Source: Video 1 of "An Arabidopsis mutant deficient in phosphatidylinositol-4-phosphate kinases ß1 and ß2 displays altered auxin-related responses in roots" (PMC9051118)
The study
The authors compare roots of wild-type Arabidopsis thaliana (Col-0) seedlings with those of a double mutant lacking two lipid kinases, PI4Kβ1 and PI4Kβ2. They examine root growth, auxin-related processes, vesicle trafficking and the actin cytoskeleton.

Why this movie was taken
It is the wild-type (label WT) recording of the gravistimulation test; the mutant is in a separate movie. Five-day-old seedlings on agar medium were rotated by 90° and imaged on a microscope with a horizontal set-up (Zeiss LSM880), so that root length and root tip angle could be measured over time. Single greyscale panel assembled from tiles; no fluorescent marker is mentioned for this test. The direction of gravity is not marked in the frames. 36 frames; the printed clock runs from 0 to about 9 h 13 min, roughly 16 min per frame if evenly spaced (the text describes a 12 h experiment). Scale bar 200 µm.

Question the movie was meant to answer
How do the growth and the orientation of a wild-type root tip behave over the hours after the seedling is rotated relative to gravity?

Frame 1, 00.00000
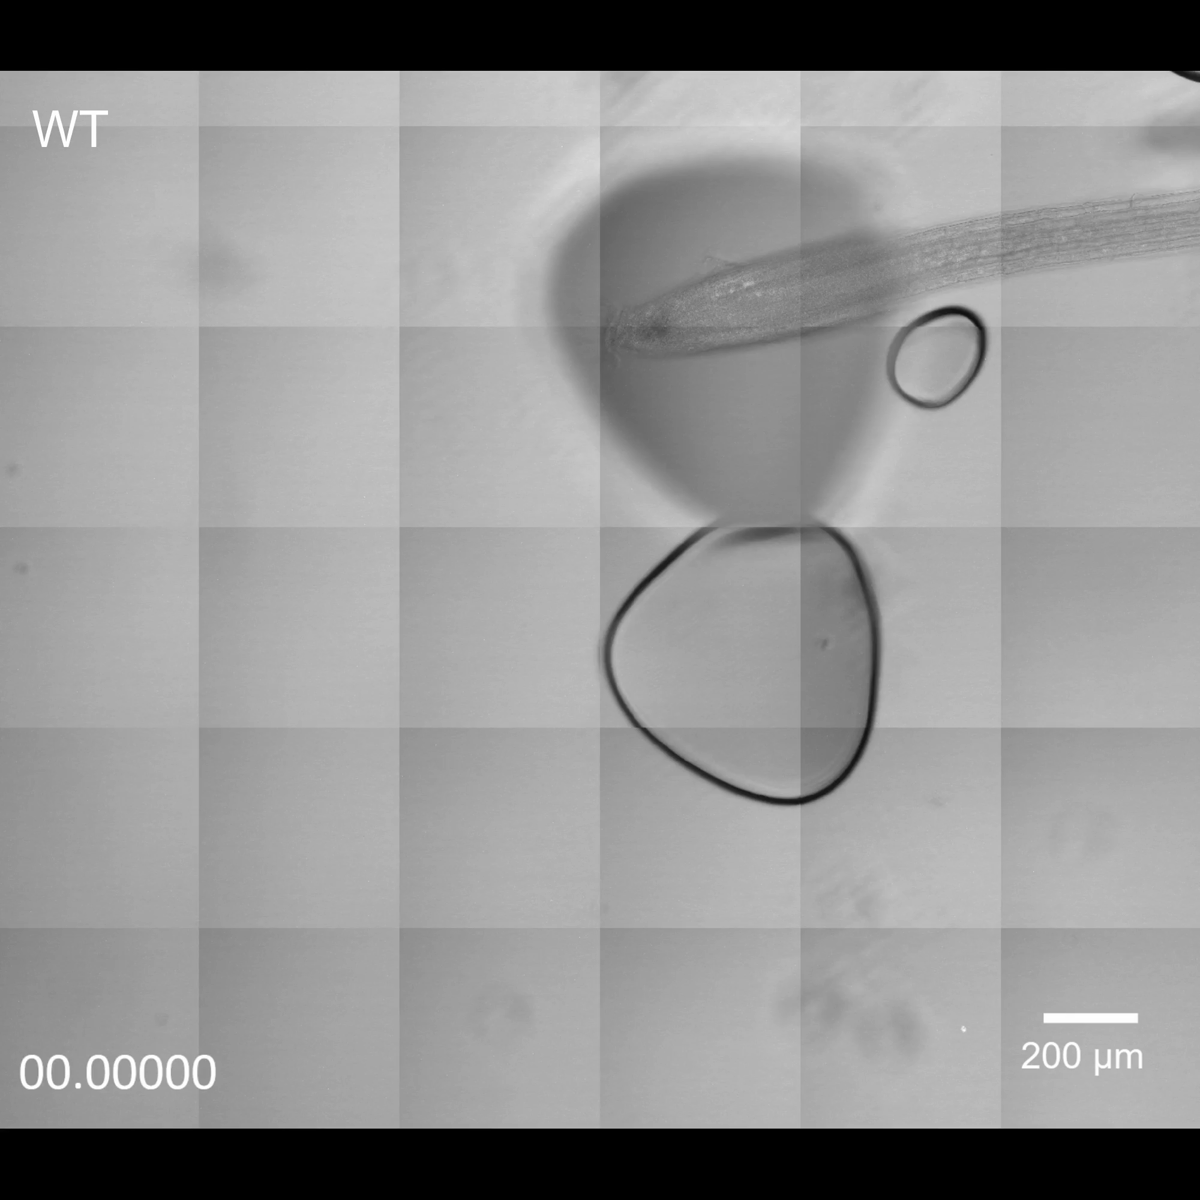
This is the growing tip of a wild-type Arabidopsis primary root, an organ that senses gravity at its apex and steers a little farther back. The root cap covers a meristem that supplies cells, and behind it the elongation zone drives the tip forward as turgor stretches yielding walls. From other work, starch-filled amyloplasts settle in the columella cells of the cap, PIN carriers are redistributed, and more auxin flows to the new lower flank. Auxin restrains elongation there, so the faster upper flank bends the tip downward. Carrier placement depends on vesicle trafficking, which is why this recording serves as the reference for the PI4Kβ1/PI4Kβ2 double mutant.

At clock zero the root lies nearly straight, its tip only about 10–15° off horizontal with no sharp bend, so the differential growth response is not yet visible. If gravity points toward the bottom of the image, as seems likely, the root is strongly displaced from vertical. The dense spot roughly 100 µm behind the apex is probably the starch-rich columella, although unstained transmitted light cannot confirm this. Ragged fragments at the apex and upper flank look like cap cells being shed. Sensing may already be under way, but auxin and amyloplast movements cannot be seen here.

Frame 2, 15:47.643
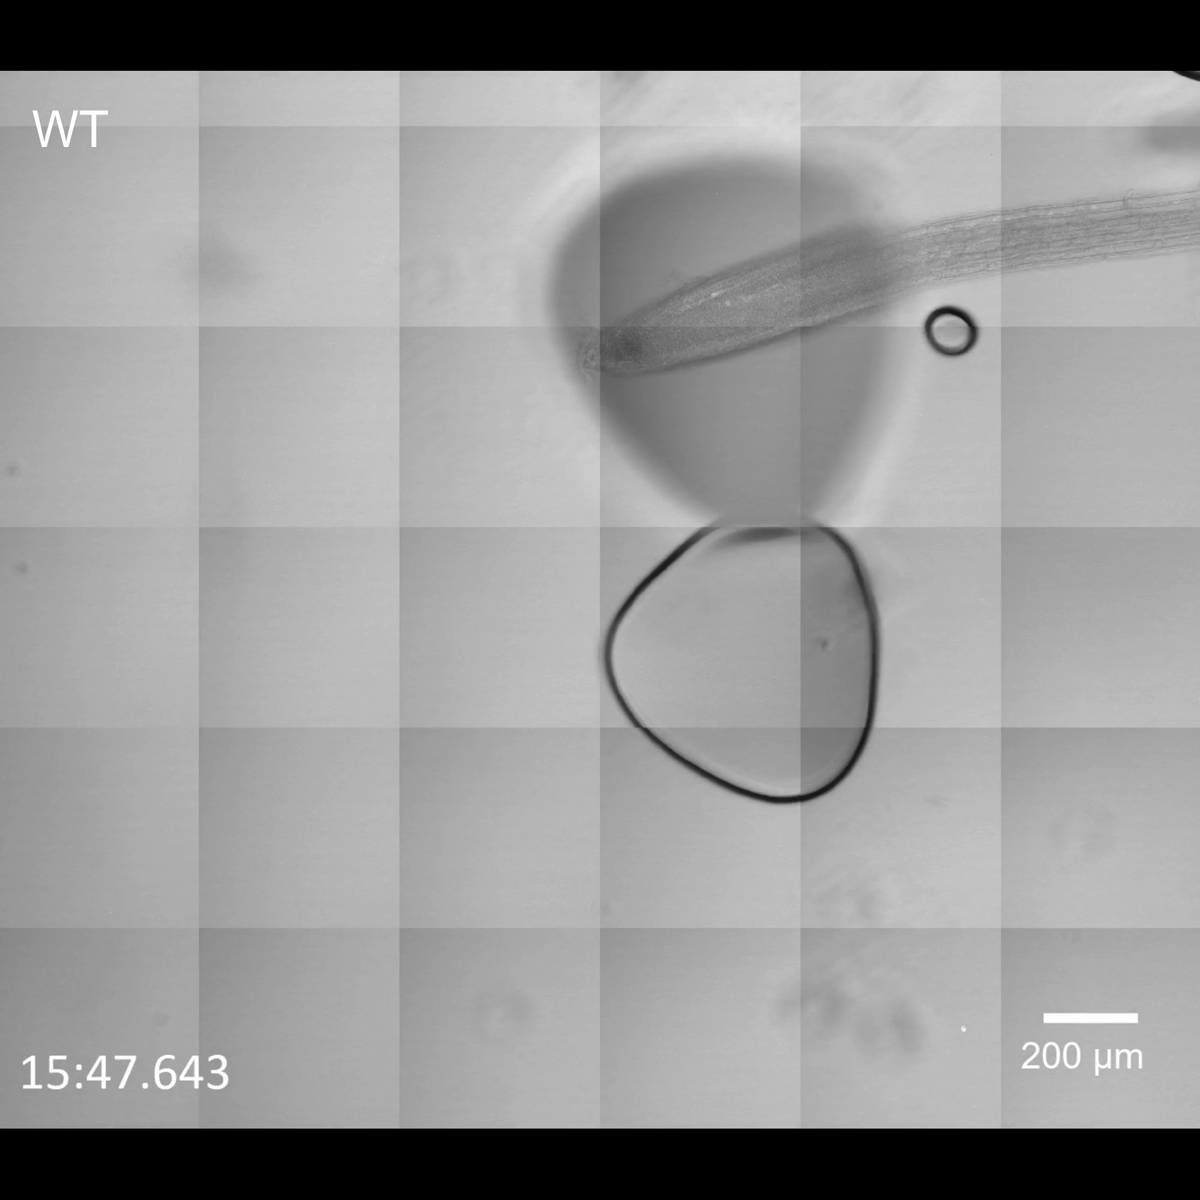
The root has begun to bend while still growing: its apex advances roughly 70 µm in about 16 min, some 4–5 µm/min, and the terminal part tilts downward by an additional 5–10°. The older, mature part hardly moves, so stage drift does not explain the change. The whole meristem swings as a fairly straight unit, with the curvature spread over a region several hundred micrometres behind the apex. That is where cells elongate, and it fits the upper flank lengthening slightly faster than the lower one.

Underneath, auxin is probably already higher along the lower flank, slowing expansion there within minutes, as shown in other Arabidopsis roots. A slight passive shift on the medium could add to the tilt. The lag cannot be measured, because the delay between rotation and clock zero is unknown. The putative columella looks larger and darker, but focus and tile shading could produce that, so it says nothing about starch.

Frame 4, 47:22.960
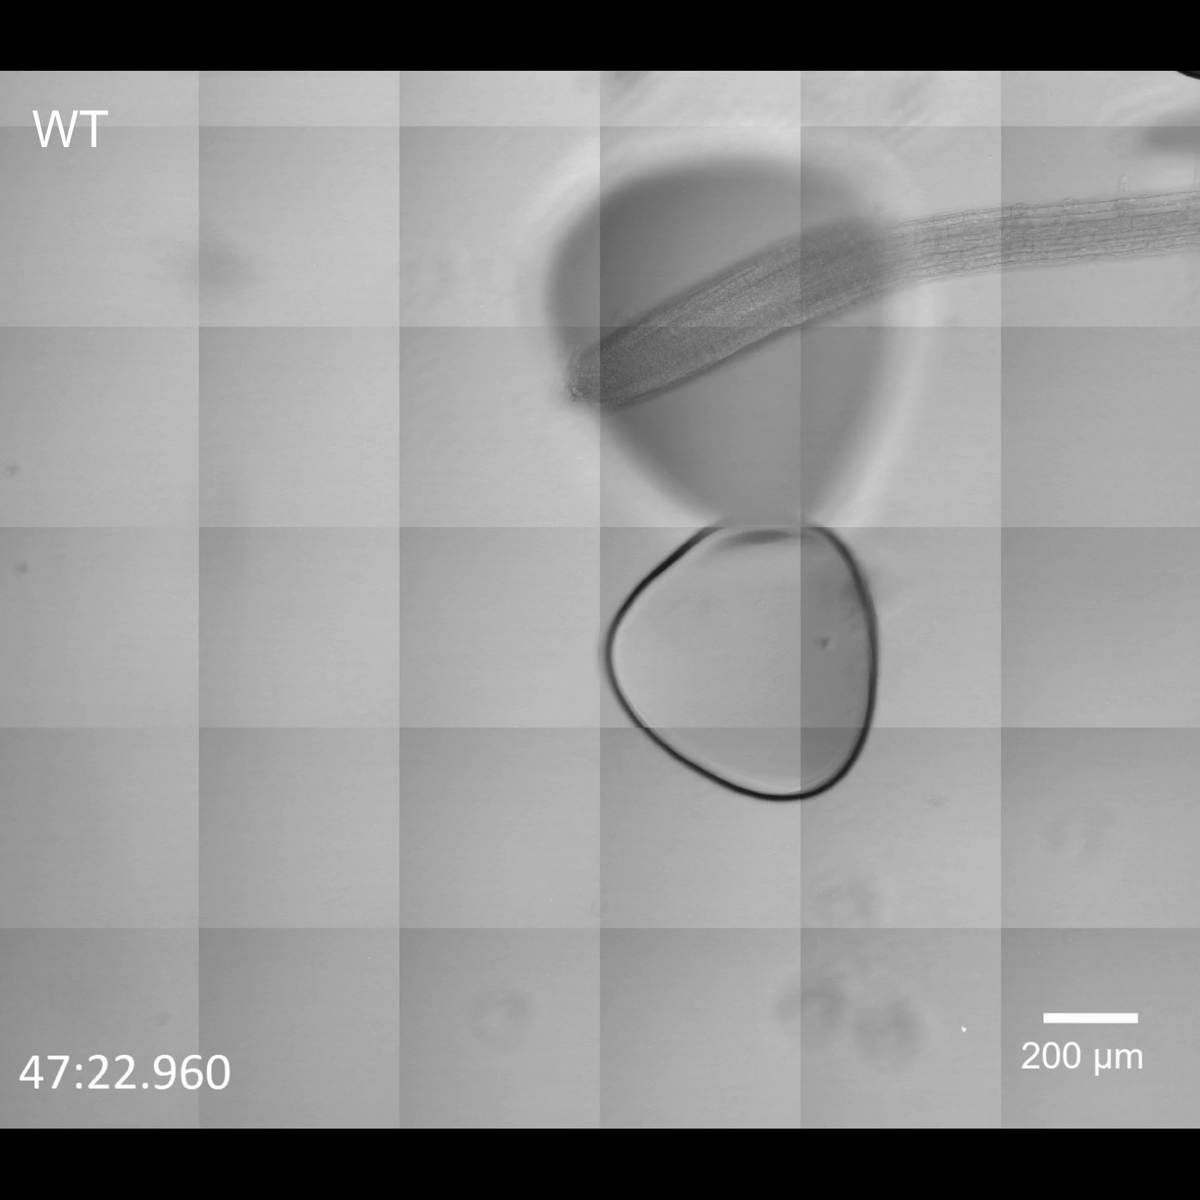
The root keeps turning downward as it grows, so the differential growth response is now sustained. The terminal part tilts another 9° or so, to roughly 25–30° below horizontal, while the mature root farther back stays almost in place. The meristem and cap still swing as one stiff unit. Curvature remains spread through the elongation zone, whose upper side looks slightly more convex, as expected if auxin, probably higher along the lower flank, is restraining wall expansion there. A local passive shift remains possible, because an air bubble beside the root vanished early in this interval.

The tip tissue moves about 135–140 µm in 32 min, a little over 4 µm/min including the swing. That is close to the rate of the first interval, so elongation has not slowed while the root steers. Cap fragments blur the apex itself, so the firm tissue just behind it gives the safer measure.

Fine projections on the mature upper flank are probably young root hairs coming into view. The putative columella has lost contrast, more likely through focus, rolling or the edge of the bubble's shadow than starch loss.

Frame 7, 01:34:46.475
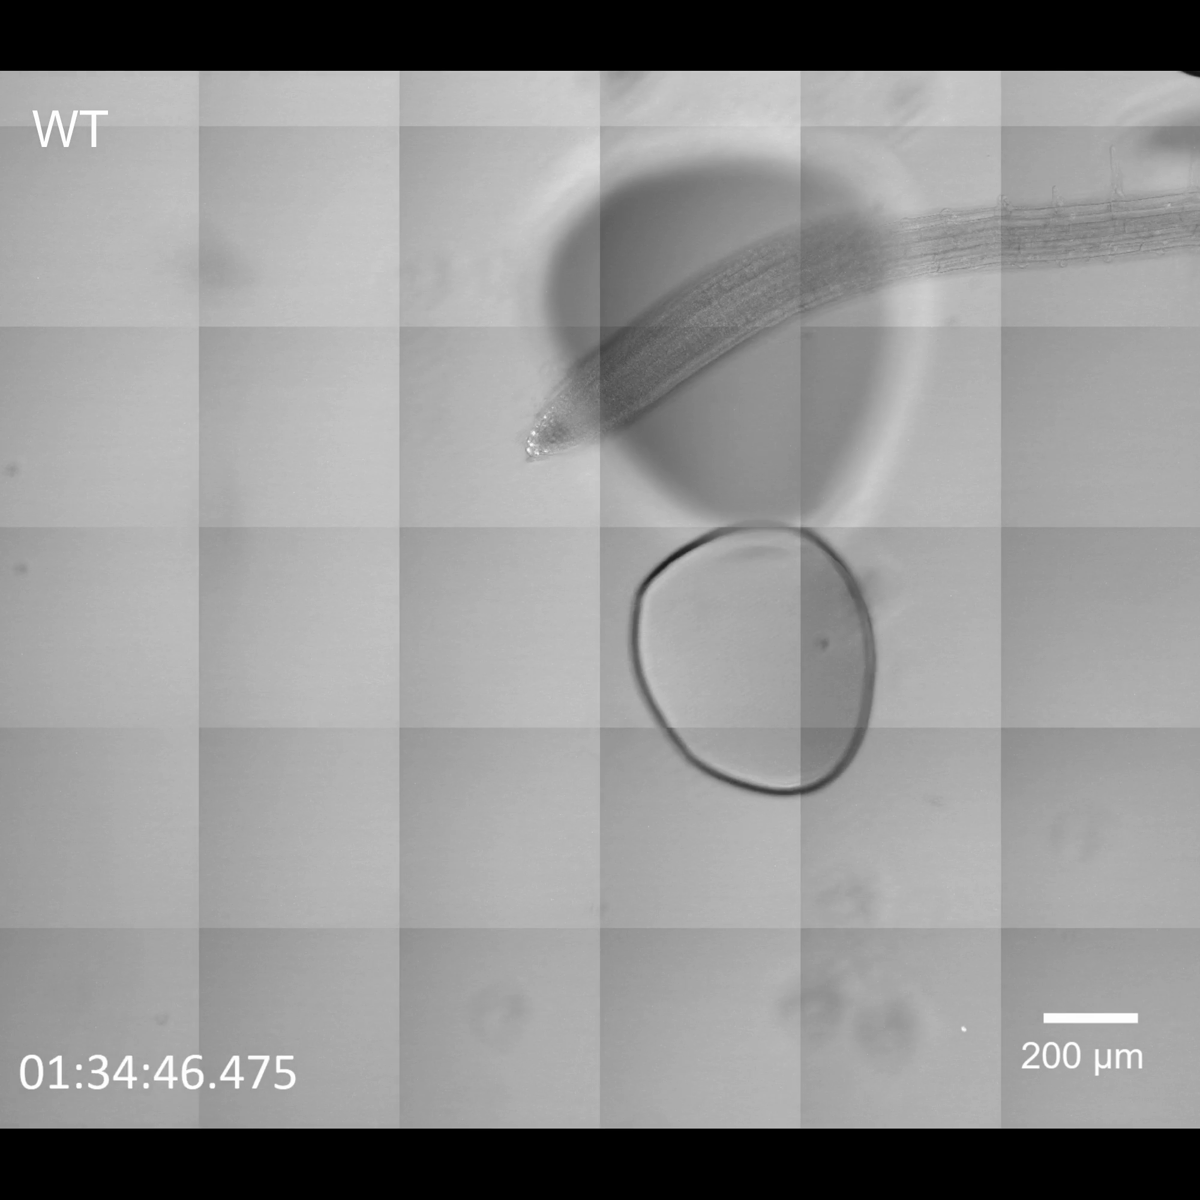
The root is now in the main phase of its bend: the terminal part has turned another 10–15°, to roughly 35–40° below horizontal, while the mature root holds its place. The elongation zone forms a smooth arc, convex above, so its upper-flank cells have lengthened more than the lower ones. Higher auxin on the lower flank probably sustains this difference, although auxin cannot be seen here.

The apex advances about 165 µm in 47 min, close to 3.5 µm/min and fairly even, so the root grows while it steers. It is slightly slower than in the first three quarters of an hour, when swing added to the tip's travel. The even steps argue against a passive slip as the main cause.

On the mature upper flank, epidermal cells are extending root hairs: one lengthens from perhaps 40 to 100 µm, which supports the earlier identification. Bright grains now stand out in the cap, possibly refractile plastids or loosening cap cells, but the apex has left the bubble's shadow, so they do not demonstrate amyloplast movement.

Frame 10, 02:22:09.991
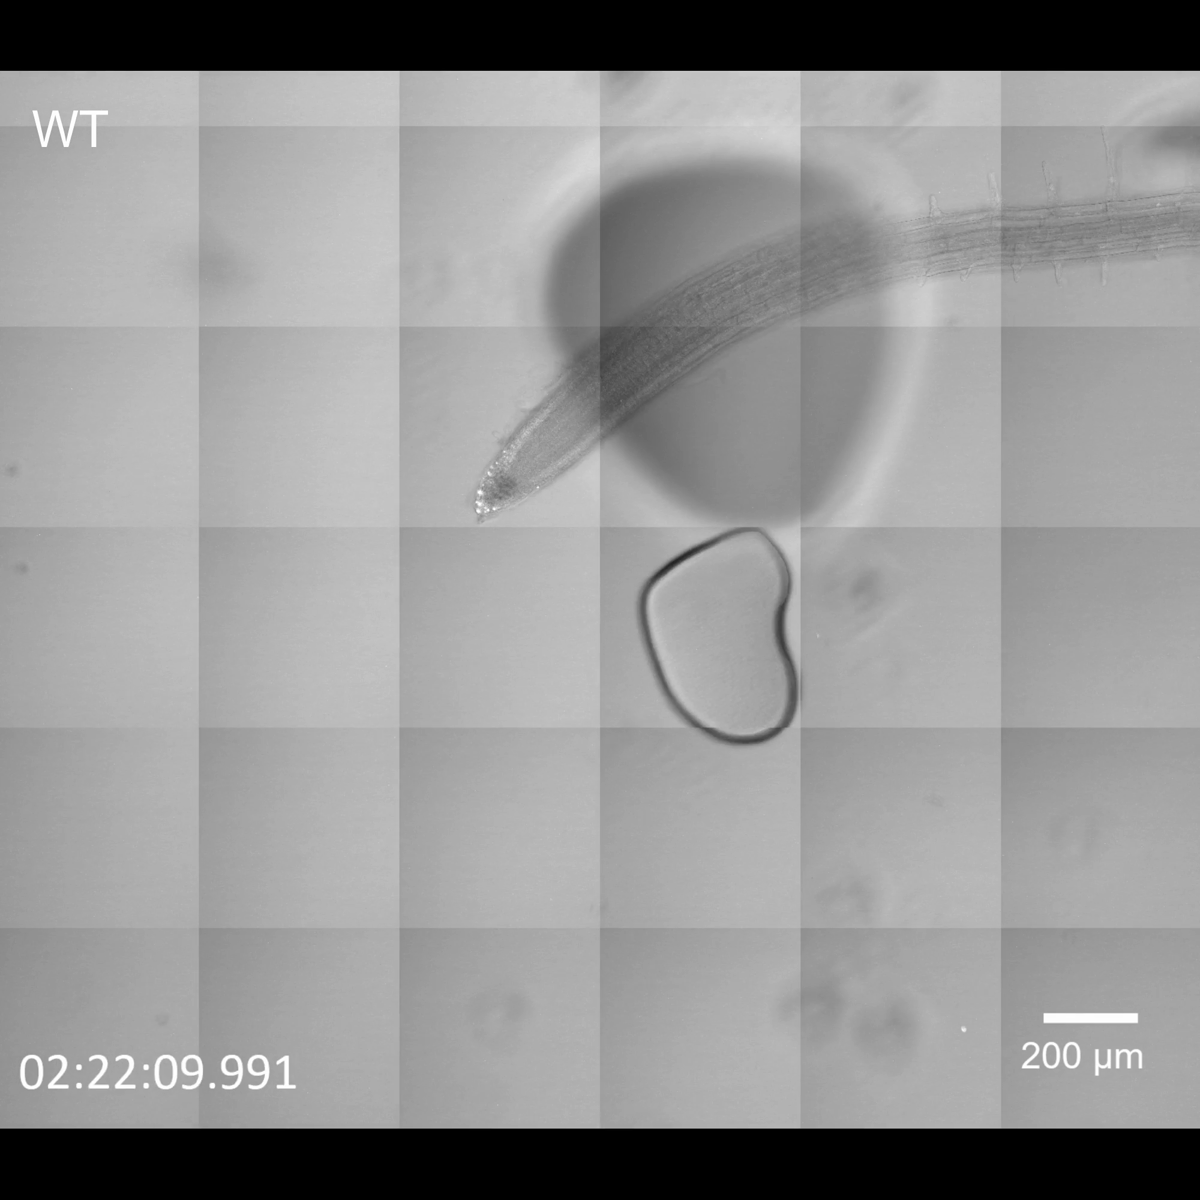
The root keeps growing at an almost unchanged rate but its steering is fading: the apex covers another 165 µm or so in 47 min (about 3.5 µm/min, in even steps), while its terminal part turns roughly 10° more, to about 45° below horizontal. The turn weakens through the interval, from about 5° in the first 16 min to less than 2° in the last. Lower-flank cells are probably still elongating less than upper-flank cells, but by a shrinking margin. In other Arabidopsis roots the lateral auxin gradient disappears when the tip is about 50° from vertical (PMC7601833), close to the angle reached here; this recording cannot show whether auxin does so.

The older arc stays almost in place while the tip steepens ahead of it, so the new bending arises in younger cells nearer the apex.

Behind it, epidermal cells now bear hairs on both flanks and closer to the tip, so differentiation follows the growing apex. The dark putative columella and bright grains travel with the cap; the grains line its outer upper edge, favouring peripheral cap cells over sedimenting amyloplasts.

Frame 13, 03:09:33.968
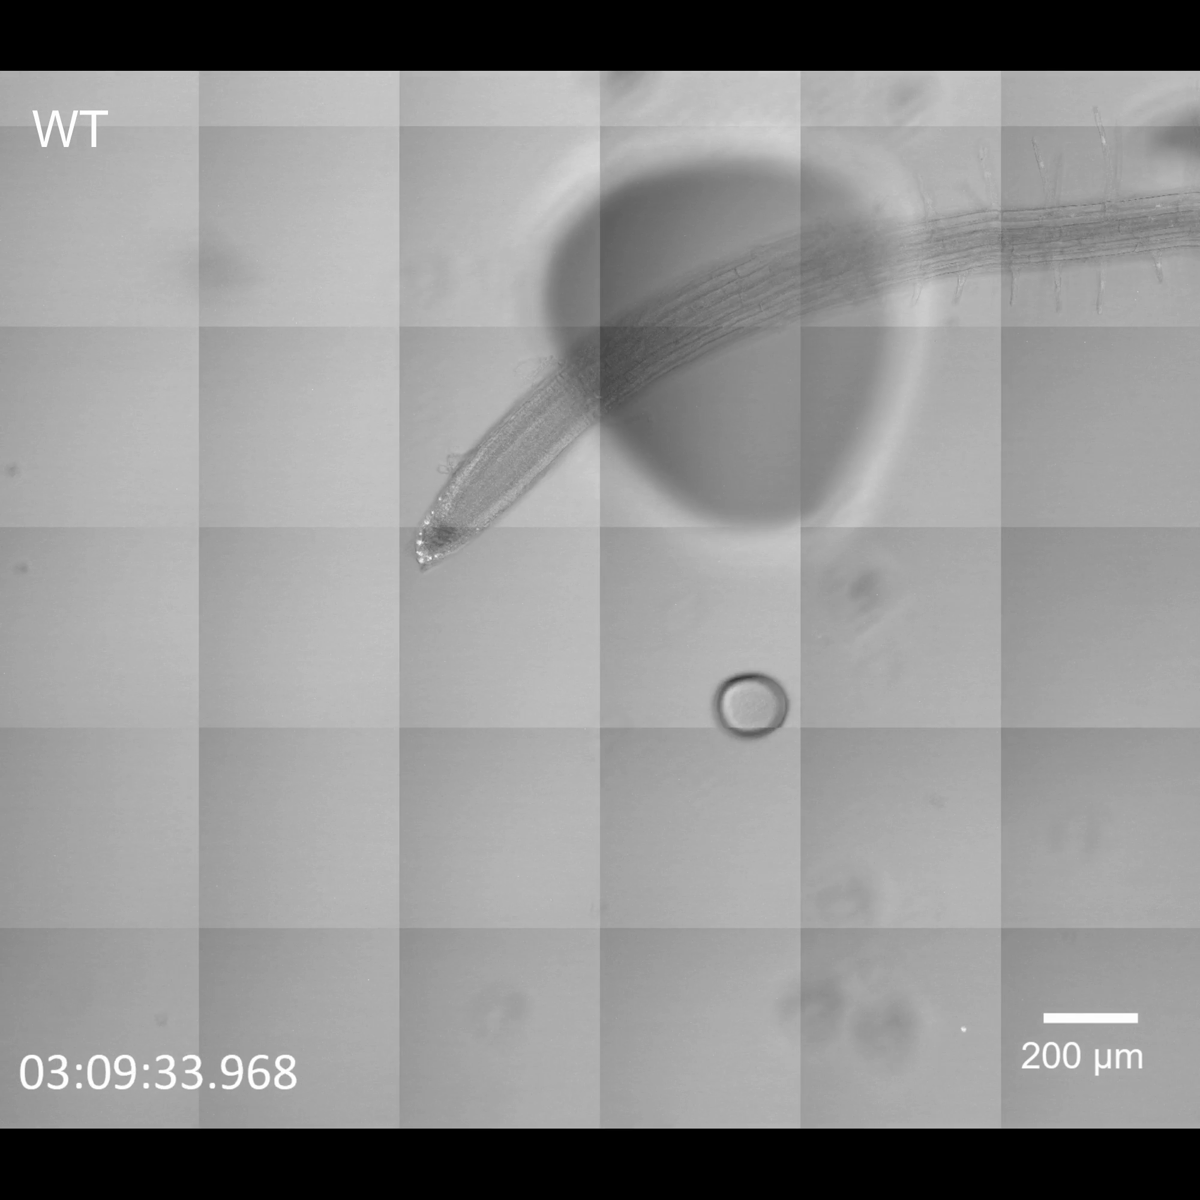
The root keeps growing but now turns only slowly. The apex advances another 165 µm or so in 47 min, about 3.5 µm/min, while the terminal part steepens by only 4–5°, to just under 50° below horizontal. That is less than half of the previous turn but not a standstill, so the slowing affects steering rather than growth.

The tip travels at only 35–40°, about 10° shallower than its own axis. The basal part of the arc explains this: its growing tissue has moved roughly 20 µm toward the outer, convex side, so the bend there is opening while the tip still turns a little. Lower-flank cells in that stretch must be lengthening at least as fast as upper-flank ones. Fading of the auxin gradient, which in other Arabidopsis roots is lost at about this angle (PMC7601833), or active straightening of a curved organ could each produce this; contact with the medium could also contribute.

Behind it, root hairs keep extending: several gain about 50 µm, roughly 1 µm/min, consistent with ongoing tip growth. A loose flap on the upper flank travels with the apex, probably lateral root cap cells peeling away while still attached.

